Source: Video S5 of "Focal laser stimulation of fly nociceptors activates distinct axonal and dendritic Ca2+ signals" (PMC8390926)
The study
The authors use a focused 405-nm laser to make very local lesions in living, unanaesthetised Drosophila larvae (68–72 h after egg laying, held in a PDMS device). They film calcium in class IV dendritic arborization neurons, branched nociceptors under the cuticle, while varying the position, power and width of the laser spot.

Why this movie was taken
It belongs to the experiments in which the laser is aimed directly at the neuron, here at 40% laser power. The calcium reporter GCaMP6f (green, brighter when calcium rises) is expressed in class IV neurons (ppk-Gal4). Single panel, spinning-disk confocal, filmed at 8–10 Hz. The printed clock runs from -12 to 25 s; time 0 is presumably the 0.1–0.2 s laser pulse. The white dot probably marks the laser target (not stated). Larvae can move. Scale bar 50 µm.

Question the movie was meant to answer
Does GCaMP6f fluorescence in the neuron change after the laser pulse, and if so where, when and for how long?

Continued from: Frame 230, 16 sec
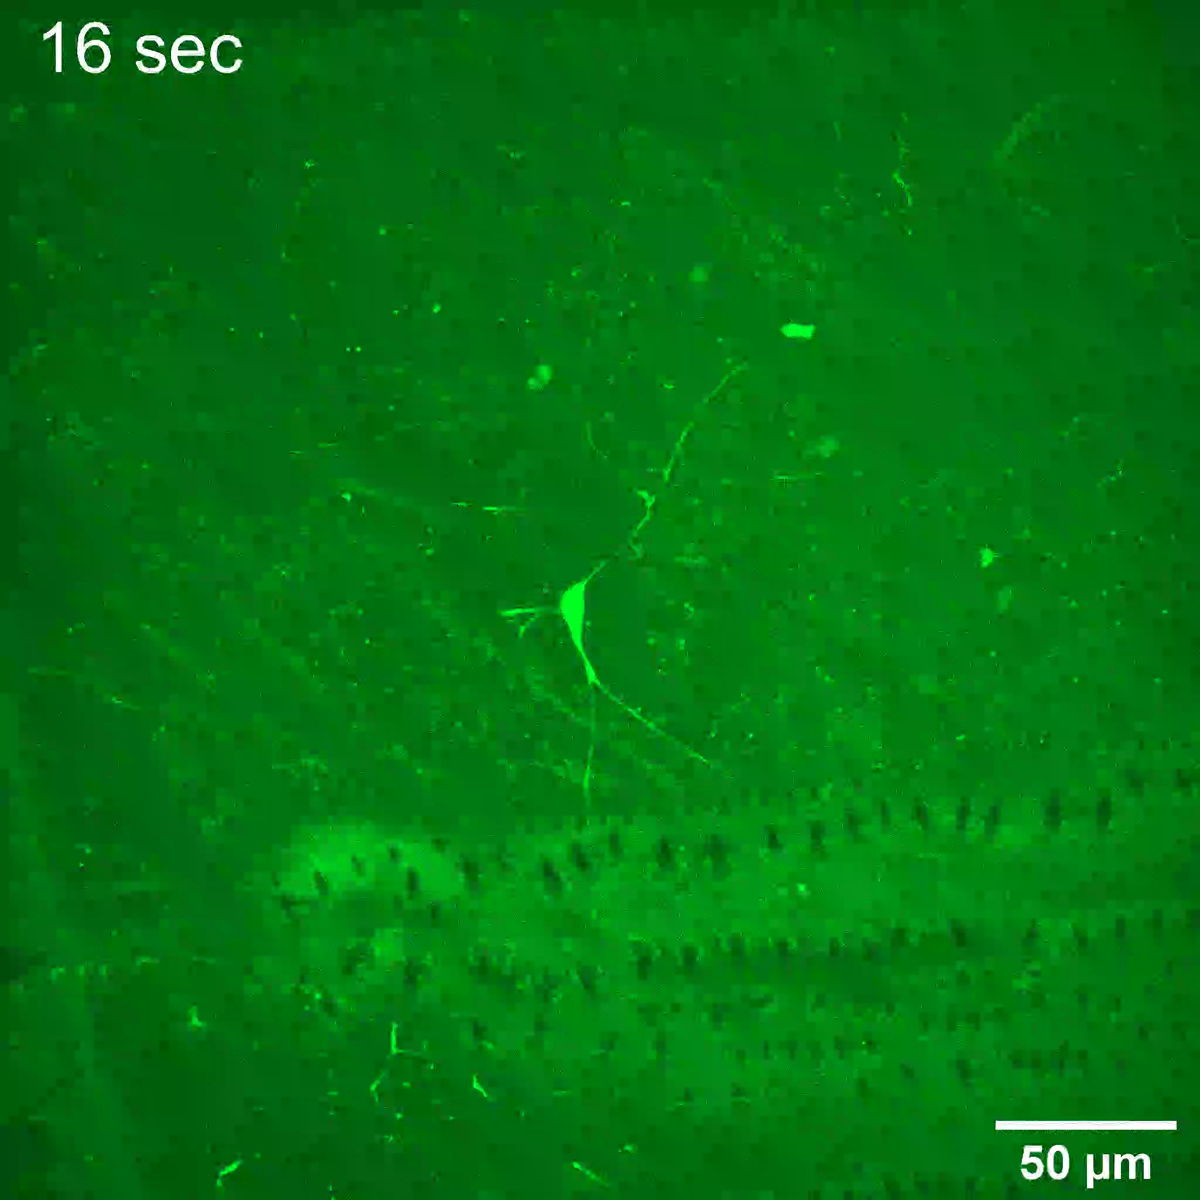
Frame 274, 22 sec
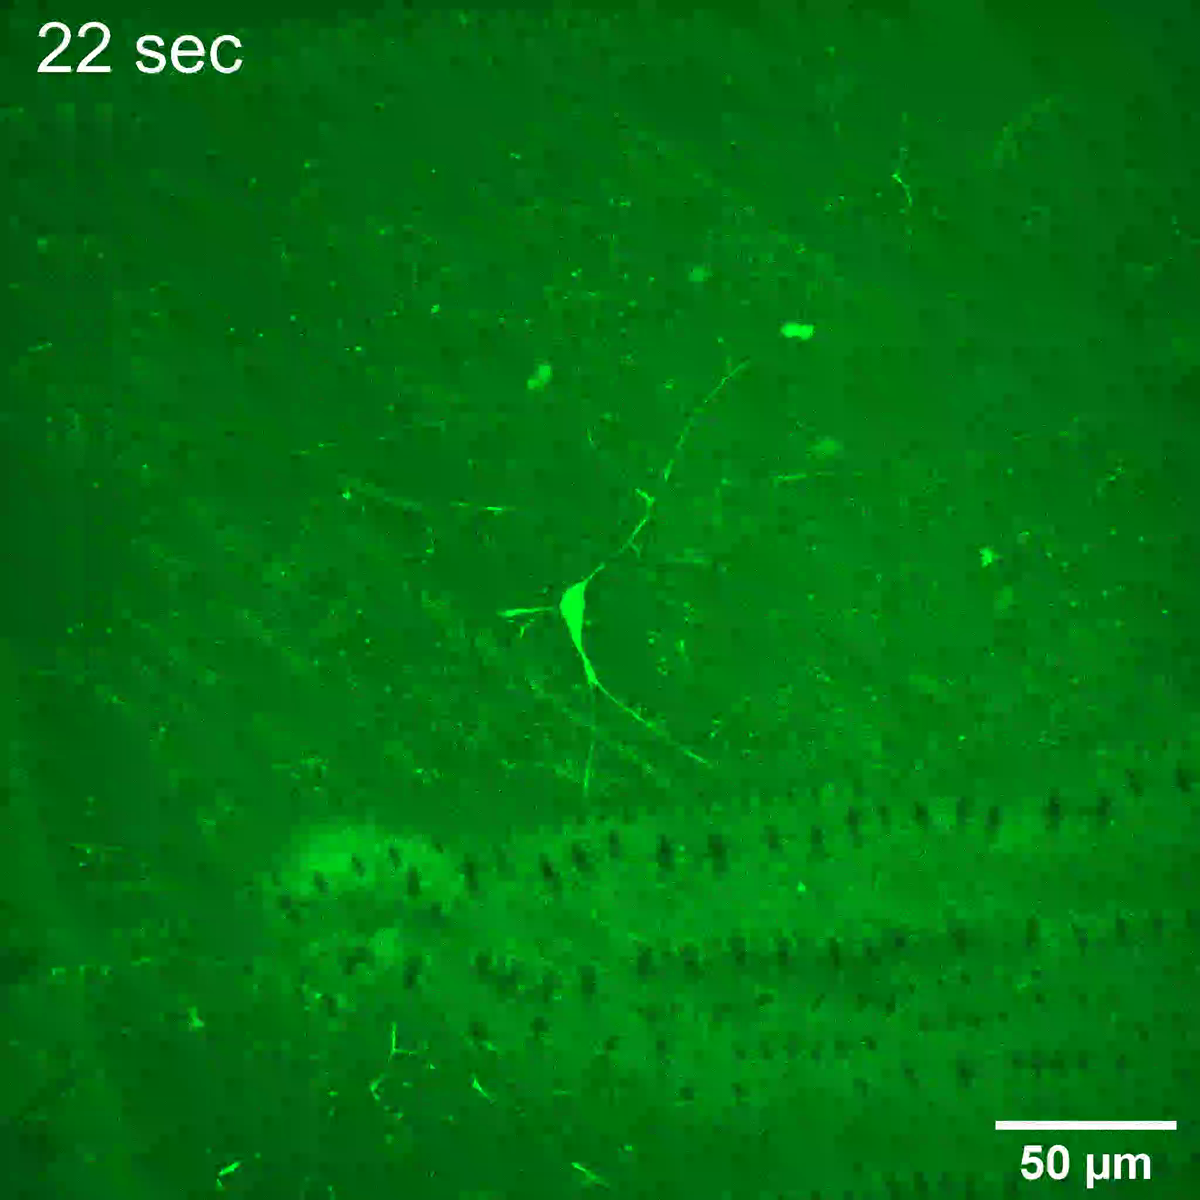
The class IV neuron has settled near its resting calcium level, with no second rise over these six seconds. Its primary dendrites are traceable for about 60 and 80 µm from the cell body, close to their extents before the pulse, so pumps and exchangers have probably restored calcium balance. A few twigs, including some beyond the denticle belt, look slightly fainter, but by no more than compression could cause.

The stretch from the cell body to the main branch point is now straighter and nearly continuous, so the kink and gap in my last note were probably compression effects rather than early damage. The dendrite heading toward the denticles likewise loses a segment at about 18 to 19 s and regains it by 20 s, too quick and complete for severing and repair.

The cell body and body wall stay still. A response lasting roughly ten seconds that recovers fully enough to leave the arbor quiet fits transient excitation or a small, resealed injury; neither rules out slower damage.

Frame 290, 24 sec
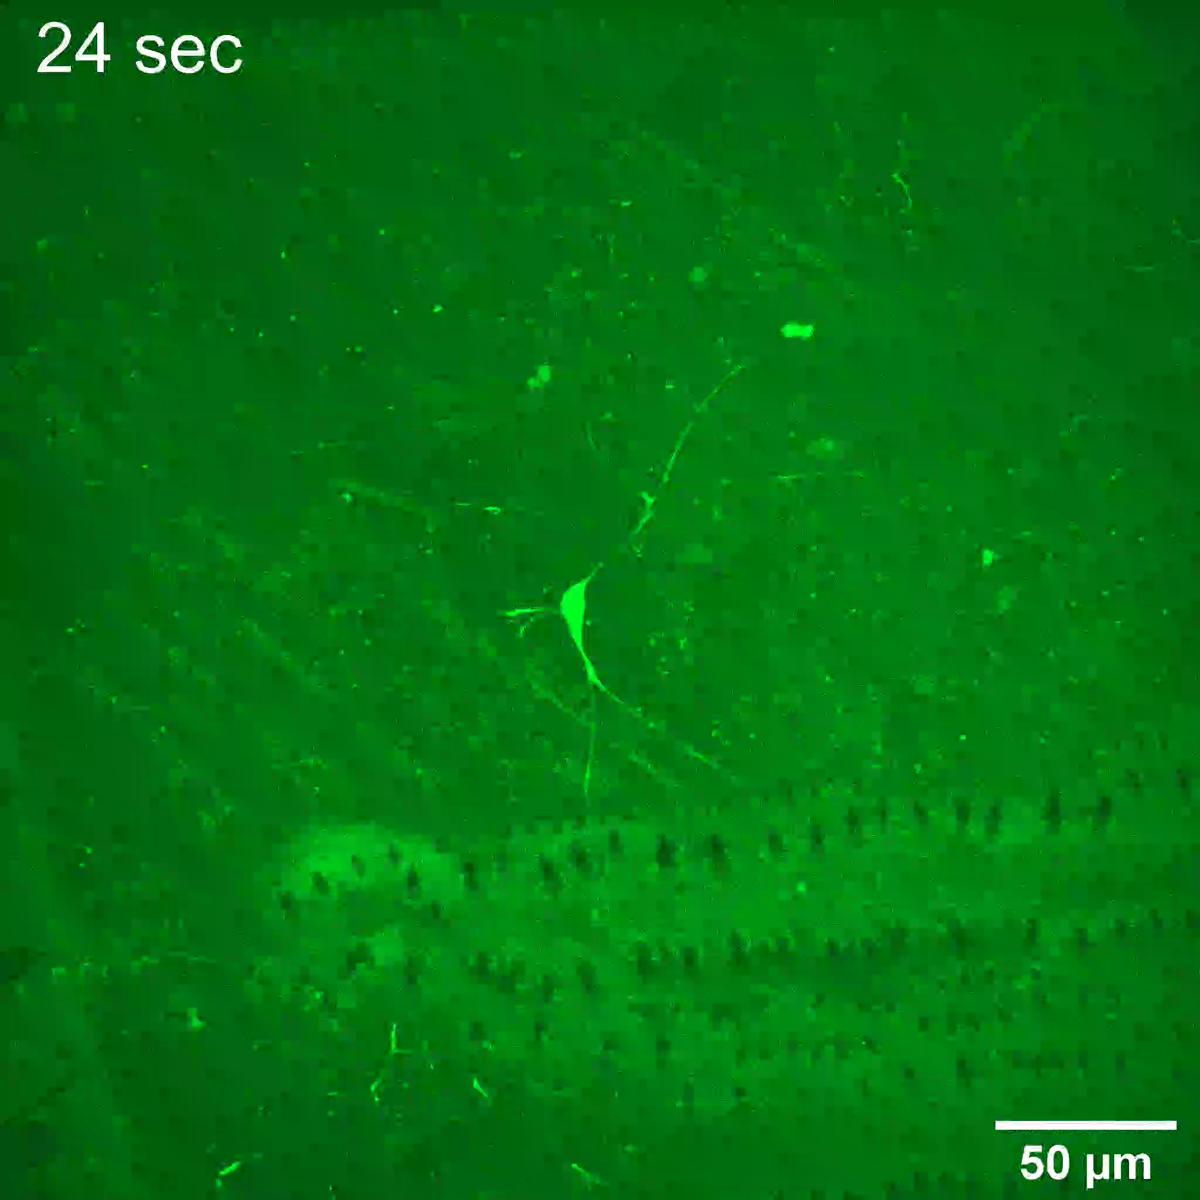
The class IV neuron stays near its resting calcium level, with no second rise over these last two seconds. GCaMP6f holds steady in the cell body, the side twigs and the branches beyond the denticle belt. The dendrite toward the denticles fades along its middle, and a gap reopens between the cell body and the main branch point, but both changes appear abruptly at the end, as the cuticle texture is redrawn. They are therefore more likely compression than falling calcium or severing. The apparent continuity of that stretch in my last note was equally weak evidence that it is intact.

The neuron thus gave one arbor-wide calcium response, which rose within about a second and cleared over roughly ten, with no visible body-wall contraction. That pattern fits transient depolarisation followed by pumping, but cannot tell whether light-sensitive channels, heat or a small resealed tear triggered it.

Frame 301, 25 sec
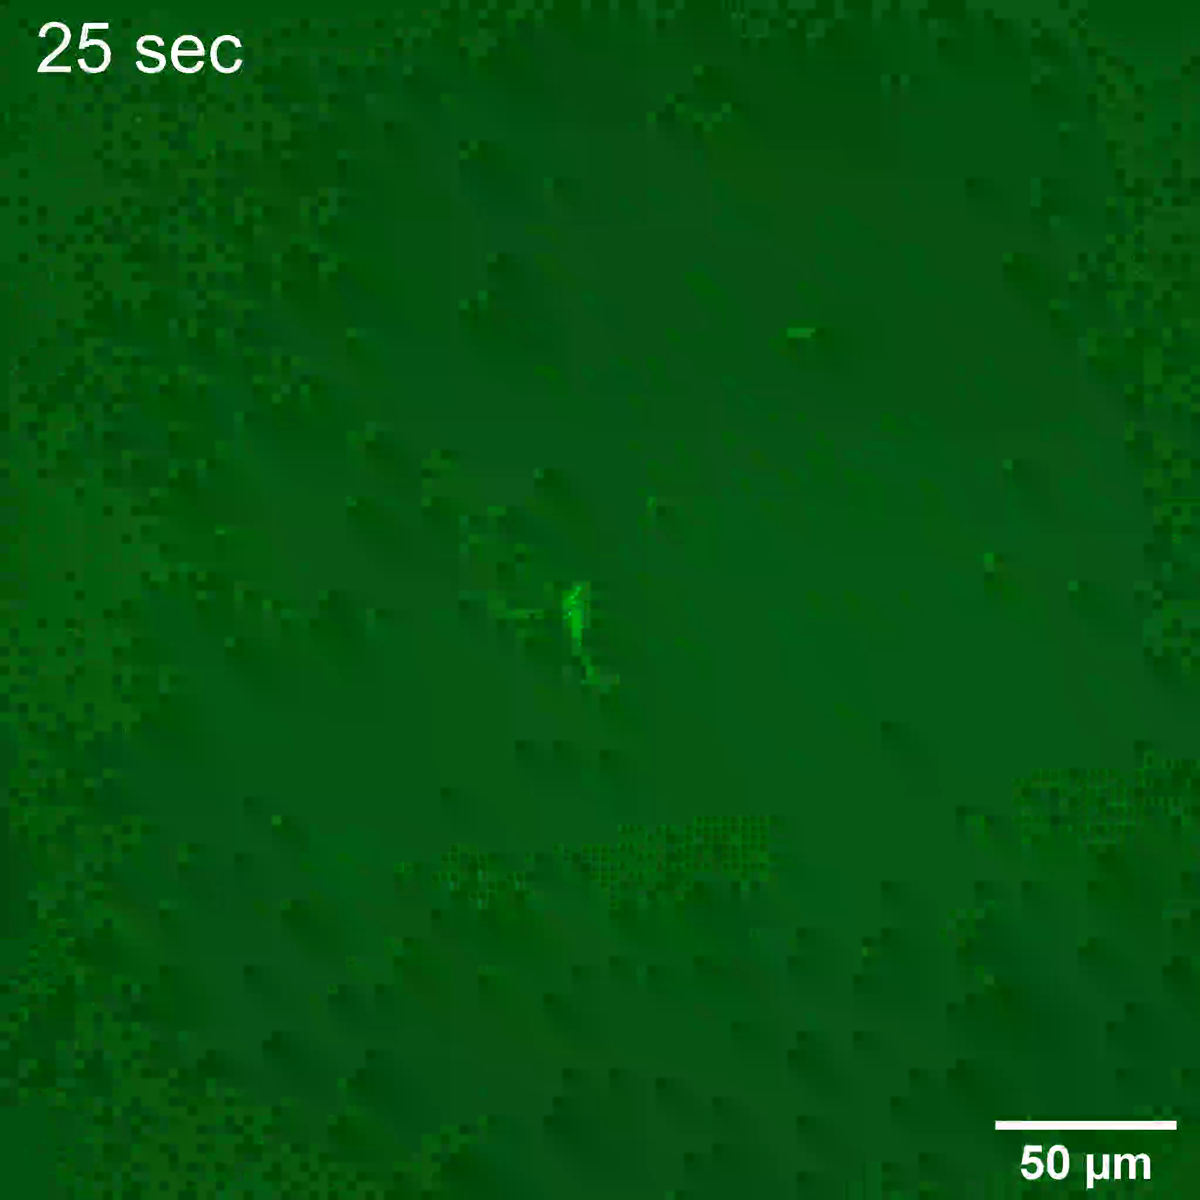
The class IV neuron stays near its resting calcium level to the end of the readable recording, with no second rise. Through almost all of this last second or so, GCaMP6f holds steady in the primary dendrites and the branches beyond the denticle belt, and the body wall does not move.

The abrupt loss of the arbor at the very end is not a fall in calcium or a collapse of the dendrites. The cuticle, which does not report the neuron's calcium, darkens and breaks into coarse blocks at the same moment, so the imaging itself is failing or stopping. The cell body is still recognisable in its usual place, probably as a remnant of the earlier picture.

The quiet ending means that whatever the pulse started, whether channel opening, heating or a small tear, was no longer driving a detectable dendritic calcium load by 25 s. Whether the neuron stays healthy would need hours of follow-up.

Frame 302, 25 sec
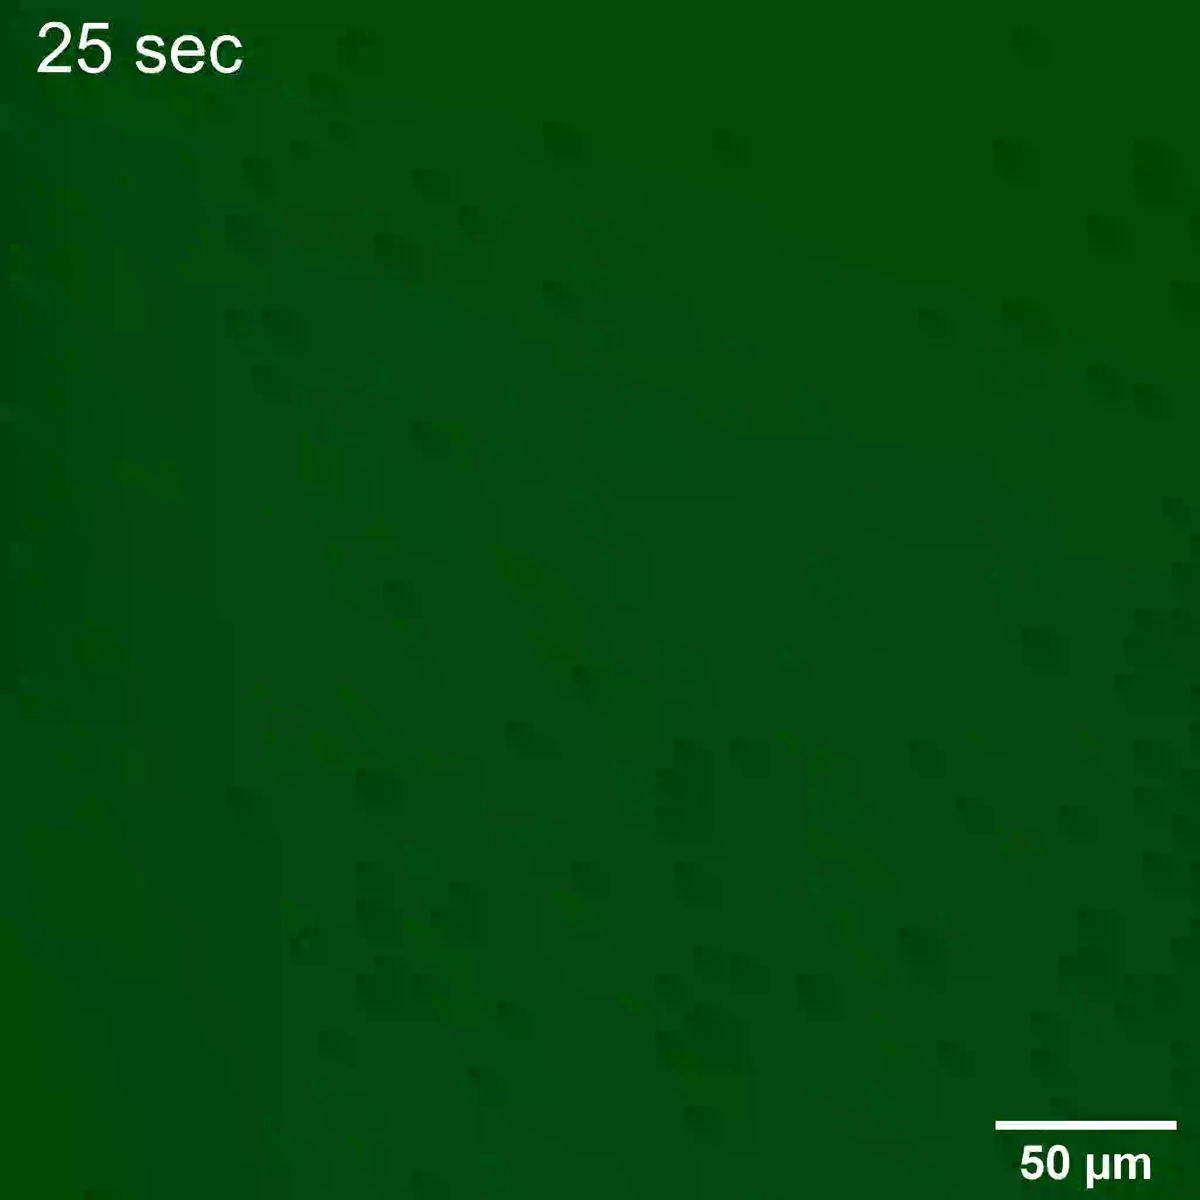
The class IV neuron cannot be followed any longer, so its calcium state here is unknown. The cell body, the dendrites and the reporter-free denticles and cuticle texture have all disappeared together, and the general glow has darkened too, within the same printed second. A fall in calcium would dim only the neuron, and cell death would not erase the denticles. A sudden movement of the larva out of focus would blur the tissue, but would be less likely to remove all its glow in one or two frames. The likeliest reading is that the imaging light went off or blank frames were recorded.

The last reliable evidence remains the quiet arbor just before, near rest about 25 s after the pulse. The conclusion stands: one arbor-wide calcium rise within about a second, mostly cleared by about 10 s, with no second rise seen. This frame adds nothing about injury, recovery or later degeneration.

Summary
Class IV neurons are nociceptors whose dendrites tile the body wall beneath the cuticle. In other work, noxious stimuli depolarise them and calcium enters through voltage-gated channels; GCaMP6f reports that calcium. From -12 s the neuron was quiet, with only the cell body and proximal dendrites standing out. A single-frame whiteout of the whole field, still printed 0 s, very probably marks the pulse on the cell body. The dendrites barely changed for about a quarter of a second, then near and far branches brightened together by about 0.4 s. The highest level was seen about 1 s after the flash. Calcium then fell smoothly and roughly exponentially: about three quarters of the rise remained at 2.6 s, half at 3.7 s and a tenth at 8 to 9 s, equally near and far. Compression redraws the picture only every 1.5 s, so apparent plateaus and steps are not biological. The main arbor then stayed at rest until the image went blank at 25 s.

A rise this fast and widespread is probably electrical spread with calcium entry throughout the arbor, followed by pumping. Infrared heating of class IV cell bodies gives the same simultaneous rise and exponential decay, through L-type channels, and blue light does not (PMC4786431). That favours heat or a small resealed tear over light sensing alone. No gross severing, beading or body-wall contraction was visible.

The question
Yes: GCaMP6f fluorescence rises and then recovers. The rise fills primary and fine dendrites over 140 µm from the cell body, as the 1 s frame shows against the dim arbor before the flash. Onset is 0.25 to 0.4 s after the flash, and the response lasts roughly ten seconds. The movie answers where, when and how long well for dendrites, but not for the cell body, which saturates the display even at rest. It cannot establish the cause alone. In two companion recordings of apparently the same neuron, a pulse beside the arbor brightened little more than one dendrite, while one touching it was followed by an arbor-wide rise, so contact seems to matter more than the flash. Another neuron hit at its cell body, probably at higher power, was brighter in the first frame after the flash and took longer to recover; one cell each is only suggestive.

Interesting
1. Dendritic calcium outlasts a flash of about an eighth of a second by several seconds, decaying over about 3 s. The neuron may keep firing, leak calcium or release stores. Stores were not needed for the heat response (PMC4786431), and cutting neurites did not drain them, but a laser placed within the cell body did (PMC11379402), as may apply here. The persistence is clear, the cause is not. Axon recording, calcium-channel knockdown, a store calcium sensor and a membrane-leak dye would separate these.

2. Branches beyond the denticle belt brighten with the targeted neuron, some perhaps a frame earlier, and recover more slowly (half at about 4.8 s, a tenth at about 13 s). They may belong to a neighbour or to the same cell with different clearance. The lag is clear, although saturation of thick pieces exaggerates it; the early start is uncertain because the image is coarse. Label single neurons in distinct colours, then aim the pulse at empty cuticle equally far from the neighbour.

3. Dendrites run to compact patches that were already bright before the pulse. One patch brightens and fades with the arbor, so it probably contains or overlies a responding dendrite; another stays constant, as autofluorescence would, and a third is saturated and cannot be judged. A calcium-insensitive membrane marker, z-stacks and a reporter-free larva would test what they are.

